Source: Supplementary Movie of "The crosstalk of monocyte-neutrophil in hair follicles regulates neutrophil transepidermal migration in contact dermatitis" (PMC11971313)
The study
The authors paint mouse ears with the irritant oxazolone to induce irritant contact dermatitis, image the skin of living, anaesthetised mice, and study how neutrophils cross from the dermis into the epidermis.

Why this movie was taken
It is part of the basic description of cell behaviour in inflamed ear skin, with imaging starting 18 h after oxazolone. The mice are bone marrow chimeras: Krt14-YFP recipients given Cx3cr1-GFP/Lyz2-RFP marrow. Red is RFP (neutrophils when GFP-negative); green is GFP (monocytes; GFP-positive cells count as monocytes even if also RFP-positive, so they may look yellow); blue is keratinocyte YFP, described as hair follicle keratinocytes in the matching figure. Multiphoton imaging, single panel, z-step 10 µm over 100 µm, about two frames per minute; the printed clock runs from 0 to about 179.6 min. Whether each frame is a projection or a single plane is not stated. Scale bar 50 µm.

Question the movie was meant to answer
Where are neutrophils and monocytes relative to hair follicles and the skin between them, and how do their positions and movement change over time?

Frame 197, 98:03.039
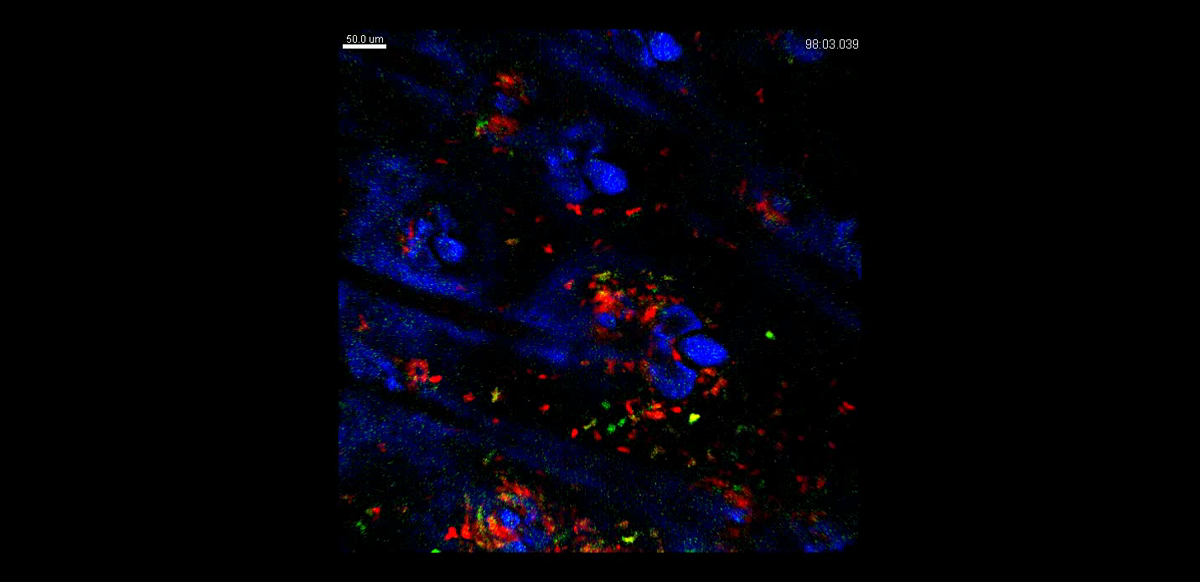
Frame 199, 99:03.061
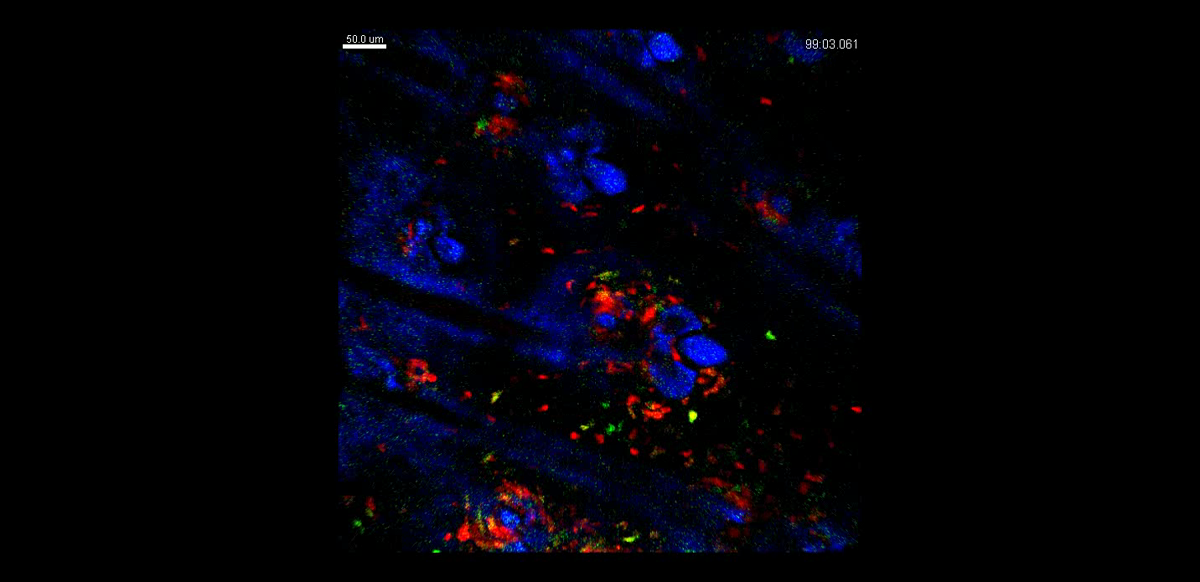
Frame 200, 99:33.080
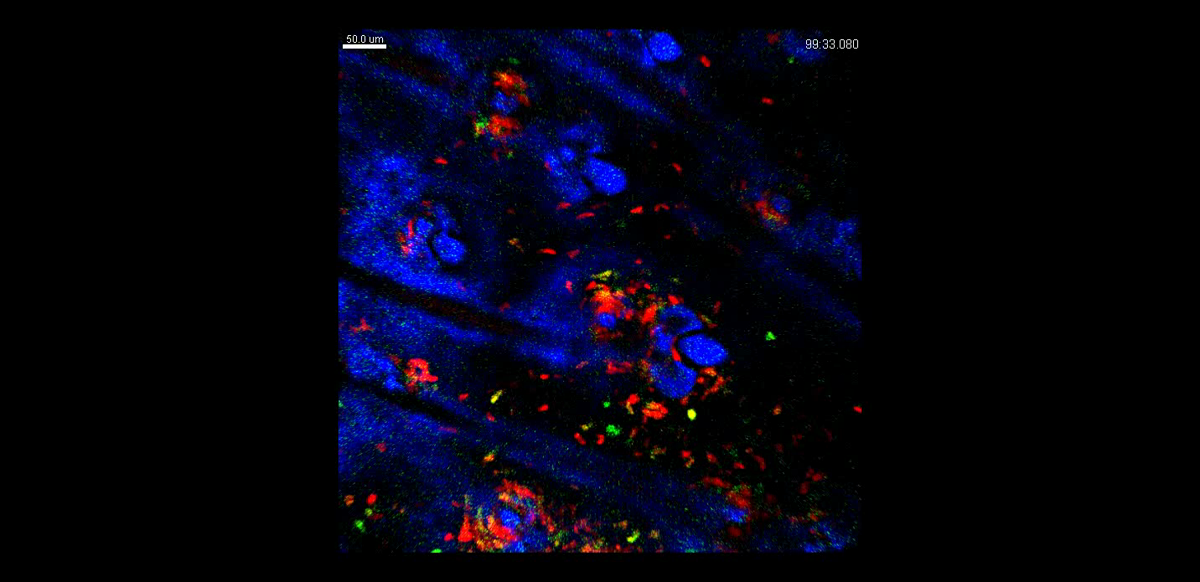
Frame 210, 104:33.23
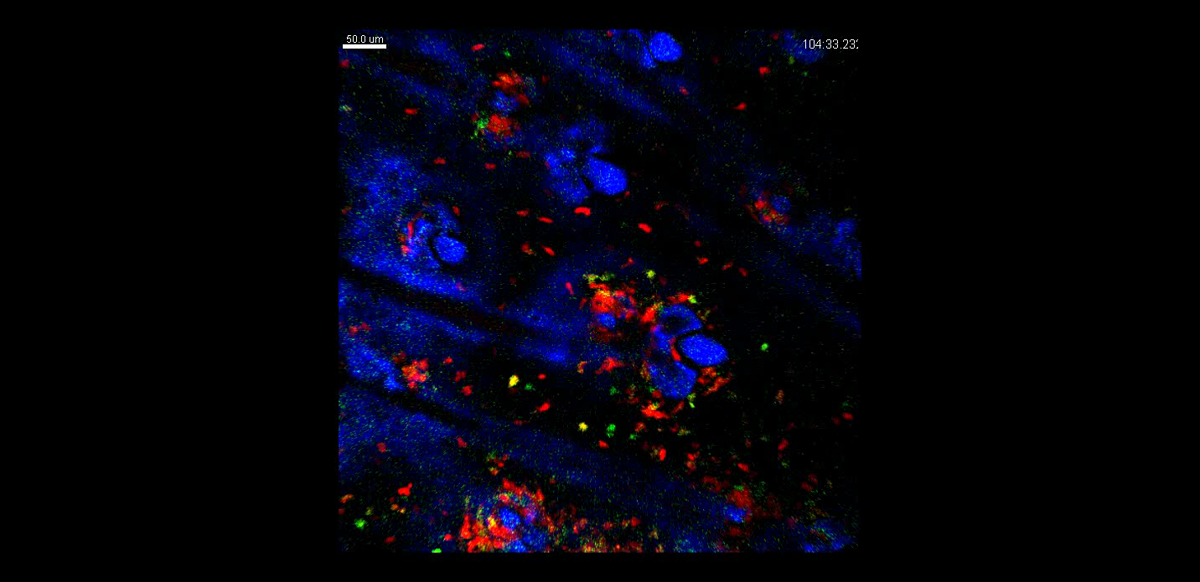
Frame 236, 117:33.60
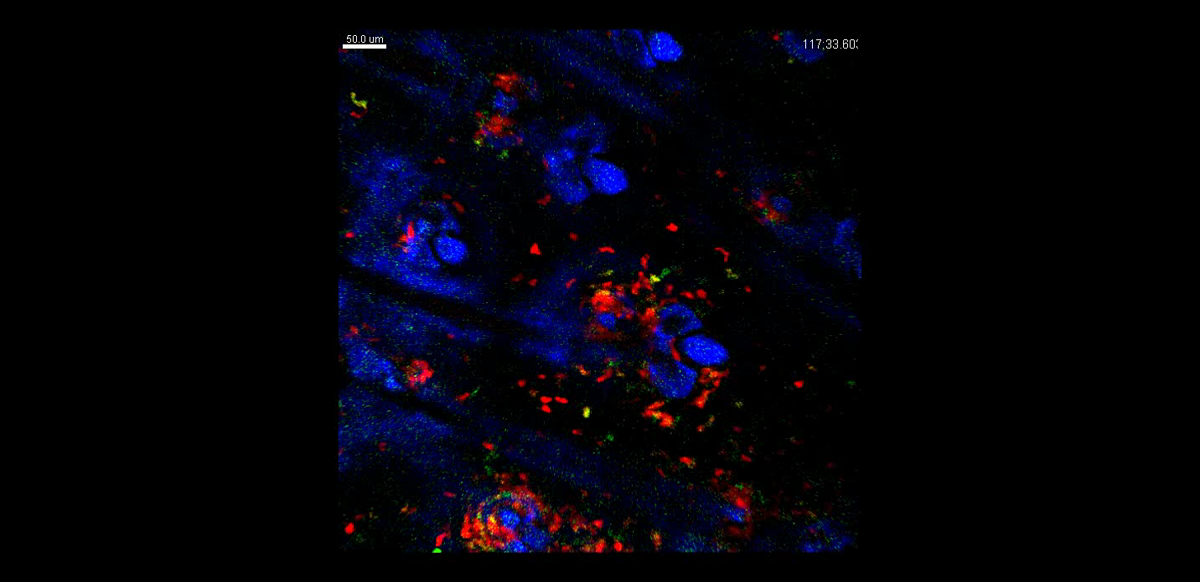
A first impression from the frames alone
The lower-left neutrophil cluster forms a rosette around a small RFP-negative hole that opens, closes and reopens. Seen: a ring with a dark centre is clear at about 87-99 min, becomes a compact mass at about 104-112 min, reopens at about 117-122 min, and is ring-like again around 137 min. Late frames show an arch or open loop with GFP-positive signal close to its inside or lower edge. The site was already occupied, with mixed GFP-RFP signal, at the start. The notes report the reshaping but not what the hole might be. Inference: RFP-positive cells may surround a fixed object such as a small follicle canal, a vessel in cross-section, a dying cell or an adipocyte. One spread RFP-positive macrophage could also make a ring.

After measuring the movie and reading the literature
Immune-cell ring repeatedly opens at one spot
In one inflamed mouse ear, a small crowd of neutrophil-like cells repeatedly formed a ring around a gap about one cell wide that closed and reopened at almost the same spot, and the movie cannot show what, if anything, lies in the gap.

The question was whether the lower-left red cluster really forms a ring around a hole that opens and closes, and what the hole is. What cannot be tested comes first: the movie has no depth information and no vessel, lipid, death or lineage label, so the content of the hole and the cells' identity remain open. This is one cluster in one mouse.

The ring is real. In frames 190-199 central red falls to surrounding background while the rim is about six times brighter. The gap is about 6-8 µm wide, depending on which scale is right. It is a closed ring in about a third of frames after 173 (61 of 185) and often an open arch.

The timing differs from the first reading. At 87-94 min the centre held a GFP+RFP+ body, which by the authors' rule counts as a monocyte. It faded over frames 189-193 and the hole appeared; whether it died, moved or changed depth is unknown. Two later sustained fillings, 215-225 and 302-311, were GFP-low. Another, partial, closure at 201-205 begins exactly at a jump in image brightness and may be partly display or focus.

The gap returns to one place. Five closed-ring episodes after frame 173 scatter by 1.5 px, and nine over the movie by 2.3 px. All ten threshold tests were tighter than random placement in the cluster, although that comparison is lenient; a stricter one was borderline for four later episodes (p=0.044) and negative with two early ones added (p=0.23). At three comparable sites in other clusters, gaps wandered 5-8 px.

A fixed position is therefore supported; a fixed object is not shown. There is no keratinocyte peak at the hole, unlike three of three follicle cores measured, and the slight blue excess matches loss of blue under bright red. An unlabelled hair or vessel with cells passing over it remains possible (about 27%). I favour a fixed, cell-sized position through which cells pass (about 50%); this exchange is inferred, not tracked.

The source paper shows this field in Fig. 2D without outlining the cluster and describes no ring; Figs 1, 3 and Supplementary Figs 2-3 add no matching case. Swarms centred on one cell are known in zebrafish, and standing perifollicular immune clusters in mice. What is left is a modest single example. Depth-resolved imaging with vessel and death dyes would separate vacancy, vessel and dying cell.

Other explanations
1. Permanent unlabelled structure (small canal, hair or capillary in section) with cells passing over it in z: about 27%. For: fixed position; site at the edge of a YFP+ patch between dark hair-like bands; red cells gather around real follicle cores elsewhere. Against, weakly: the core is filled to annulus level in 3 sustained spells; no separate YFP peak at the hole (nearest 9-10 px away), while 3 of 3 follicle cores measured give core/annulus blue of 1.9-6.3. The hole's blue excess (1.17-1.25 after frame 173) is not evidence for keratinocytes: blue falls to 0.81-0.88 under bright red elsewhere, and before 174 the ratio was about 0.8. A vessel or hair would carry no YFP, so this does not exclude them.
2. Dying or dead cell at a swarm centre: about 10%. For: the one GFP+RFP+ central body faded just before the hole opened (n=1). Against: no death label; a small green body appeared at lower left at 191-193, so it may have moved; later refilling.
3. Chance gaps among jostling cells, or one spread RFP+ macrophage: about 8%. Against chance: checks. Against one cell: lobed rim and bodies that seem to join and leave.
4. Display, focus or drift as the main cause: about 5%; likely contributes at 199-205.

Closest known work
Nearest opened: PMC8298094 (passages): in zebrafish, swarms form around one pioneer neutrophil at the centre, which rounds up and releases chromatin. Same: a central cell with others gathering round it. Different: species, tail wound, the central cell is a neutrophil; no reopening hole in the passages read.
PMC11971313 (source, opened): same field, clusters at follicles with monocytes; does not describe this ring.
PMC7372224 (opened): neutrophils cluster at a necrotic wound core in zebrafish; dying ones typically leave the cluster. Differs in deliberate wound and death dye.
PMC10777075 (opened): notes single cells often cannot be resolved inside swarms in vivo; works on a chip.
PMC4866325 (opened): standing perifollicular clusters of T cells and antigen-presenting cells, in equilibrium with blood.
PMC11810868 (opened): intravital neutrophils in inflamed ear skin; no cluster or ring passage returned.
PMC9672103, PMC6456621 (abstracts only): fixed neutrophil exit hotspots at vessels, relevant if the site is a vessel.
Left as new: only the observation that one cell-sized gap in one cluster reopens at the same place and can be filled by GFP+ or GFP-low signal.

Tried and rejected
Keratinocyte core in the hole: suggested by a check, dropped after checks.
'The ring is unchanged across both brightness jumps': wrong for 199/200, where partial filling begins; kept only for 274/275.
'This cluster is steady while five others grew 2.5- to 7-fold': raw means are 89-96 against rises of about 2.5-7-fold, but regions were hand-drawn, our cluster is partly saturated and the display brightened. Divided by field red, the others rose about 1.4- to 4-fold and ours fell from 14.6 to 8.2. Only the difference in direction is kept.
First hole tracking failed for memory, rerun in checks.
Tracking ring cells: not attempted; borders merge and saturate.
Scale conflict: bar implies about 590 µm field, Methods 424 µm.

